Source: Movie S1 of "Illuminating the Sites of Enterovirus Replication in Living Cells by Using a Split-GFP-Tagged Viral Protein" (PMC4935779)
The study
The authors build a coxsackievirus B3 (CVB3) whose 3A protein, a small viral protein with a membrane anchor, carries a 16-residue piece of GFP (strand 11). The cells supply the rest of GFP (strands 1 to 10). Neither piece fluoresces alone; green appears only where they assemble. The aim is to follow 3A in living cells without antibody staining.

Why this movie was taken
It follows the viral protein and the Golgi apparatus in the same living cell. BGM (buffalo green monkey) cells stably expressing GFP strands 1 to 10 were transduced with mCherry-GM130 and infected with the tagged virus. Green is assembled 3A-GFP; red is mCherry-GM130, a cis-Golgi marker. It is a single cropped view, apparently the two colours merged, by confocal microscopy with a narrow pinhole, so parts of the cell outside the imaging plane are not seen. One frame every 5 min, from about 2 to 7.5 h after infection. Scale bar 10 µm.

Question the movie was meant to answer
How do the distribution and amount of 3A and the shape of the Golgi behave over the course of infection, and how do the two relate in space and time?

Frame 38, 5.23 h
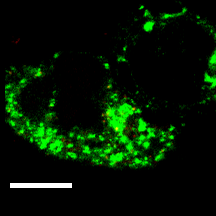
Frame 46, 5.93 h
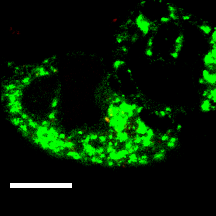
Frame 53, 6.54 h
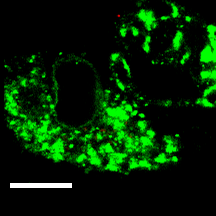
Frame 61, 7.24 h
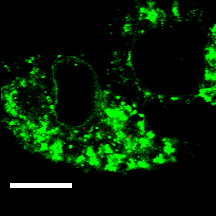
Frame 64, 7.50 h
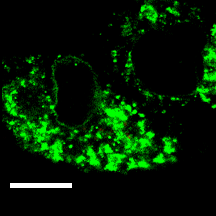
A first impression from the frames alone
Each cell makes one abrupt whole-cell switch, about 40 min apart, then nearly freezes. Frames: between 6.37 and 6.54 h the main cell's packed 3A mass loosens, its nucleus becomes a smooth oval with a 3A rim, and individual 3A patches then hold their shape and place to 7.50 h. The neighbour barely changes at that time. It makes its own switch near 7.15 h while the main cell stays still. Earlier notes place the loss of the main cell's faint diffuse GM130 marker in the same 5 min step. Inference: membrane permeabilisation with loss of energy and transport, triggered cell by cell. The background describes only 3A and Golgi behaviour, so this late step is a separate finding. A sudden change of each cell's height in the thin plane could mimic part of it.

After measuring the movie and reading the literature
Infected cell suddenly reorganises and stops moving inside
Late in infection one cell rearranges its interior within five minutes, loses a very faint loose red signal in the same step and soon stops moving inside, possibly because its outer membrane has given way; a neighbour makes a similar sudden change 40 minutes later, but is not shown to freeze.

What cannot be tested comes first. These files hold no death dye, energy sensor, z-stack or late bright field of these cells, so membrane leak and energy loss stay inferences. The paper's other movie shows no comparable abrupt step in any of nine cells.

Within this movie both cells (2 of 2) make a sudden change. Between 6.37 and 6.45 h the main cell's 3A pattern breaks in one frame: correlation falls from 0.92 to 0.42 and recovers over about four frames. Mean green barely changes while its area grows and saturation halves, so viral membranes are rearranged rather than lost from view. The nucleus becomes a smooth closed oval with a 3A rim, though the rim had begun to rise three frames earlier.

In the same frame the weak diffuse red over the nucleus disappears and stays away in all 13 later frames. It was already fading, but the fade predicts about 65 lit pixels where 2 were seen. This points to escape of a soluble protein. The caution is that this red lay only a few grey levels above a clipped floor, and red puncta flickered at frames 52 and 54, so the optical section shifted too.

Over the next 20 min the main cell becomes nearly still: seven-frame correlation 0.95, against 0.59 before. The neighbour steps at 7.15 h, 40 min later, while the main cell stays at 0.97. That argues against a stage jump. But the neighbour loses about 30% of its green from the plane, has no usable red and is not shown to freeze. The claim that each cell freezes therefore holds for one of two.

Lysis-type membrane failure is the best reading, at about 60% for the main cell and 40% for the neighbour. A change of cell height without leakage is the main rival, at about 30%. In the other movie eight of nine cells stiffen gradually, so stillness by itself is no sign of death.

The authors say this movie runs to 'the point of cell lysis'; their figure of this cell stops near 4 h, and Figs 3, 4 and 6 do not show the event. The nearest work already scores lysis of coxsackievirus-infected cells by loss of a soluble reporter. What is left as new is small: redistribution and arrest of the viral organelles at that moment, seen in one cell. Many cells, with an impermeant dye and fast z-stacks, would decide it.

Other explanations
1) Collapse or height change of the cell through the thin section without leakage, about 30%. For: single narrow-pinhole plane; new rim; filled cavity; red puncta nearly vanish at frames 52 and 54 then return; neighbour loses about 30% of its green from view. Against: red stays at zero in a nucleus still in the section for 13 frames, and motion is lost for good. It probably accompanies the main-cell event and could be the whole explanation for the neighbour.
2) Stage or focus jump, below 5%. Against: each event largely spares the other cell (main 0.97 at frame 60; neighbour 0.64 at frame 52 against 0.74 before, a small fall that continues to 0.62).
3) StackReg alignment artefact, below 5%: could hide drift of the main cell, but cannot create internal stillness or loss of red.
4) Ordinary late packing slowing organelles: seen in 8 of 9 S2 cells, so stillness alone does not diagnose death. Against here: stillness follows a discrete break.
5) Saturation hiding motion: rejected.

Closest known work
Nearest: PMC7600424 (opened). CVB-infected living cells; lysis scored cell by cell as loss of the cytoplasmic reporter through loss of membrane integrity, frames every 15-20 min. Same: virus, single cells, soluble reporter lost at lysis. Differs: no 3A, organelle arrest or nuclear rim found in the passages read. Left as new: redistribution and then arrest of 3A organelles at that moment, in 1 cell.
PMC4935779 (source, opened): names demise and lysis in this movie without describing them.
PMC8100109 (opened): poliovirus, lysis time fitted per cell from fall of GFP; whole-cell intensity only.
PMC11598947 (opened): poliovirus-infected cells lose GFP into medium at lysis; also non-lytic spread.
PMC8310316 (opened): chromatin condensation, then membrane permeabilisation, in plaques.
PMC6561026 (opened, keyword passages): follow-up on CVB3 organelle origin; nothing on this step found.
PMC12566541, PMC7011610 (not opened, abstract openings): necroptosis in CVB3 and CVA6.

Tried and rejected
Raw 1-frame correlation as a freeze test: about 0.95 before and after; longer lags on high-passed images were needed. Nuclear area change: the hole was open to background before the step and the neighbour's void did not segment, so none is claimed. Movie S2 bright field: no clear rupture instant in the cells viewed. My first comparison with S2 (about -0.5 and -0.3 against -0.20) used different pixel scales and measures; matched, it is -0.30 and -0.24. 'Each cell nearly freezes': kept for the main cell only. S2 covers about 5-10 h, a different window. Search for cytoplasmic arrest at necrosis gave nothing close.

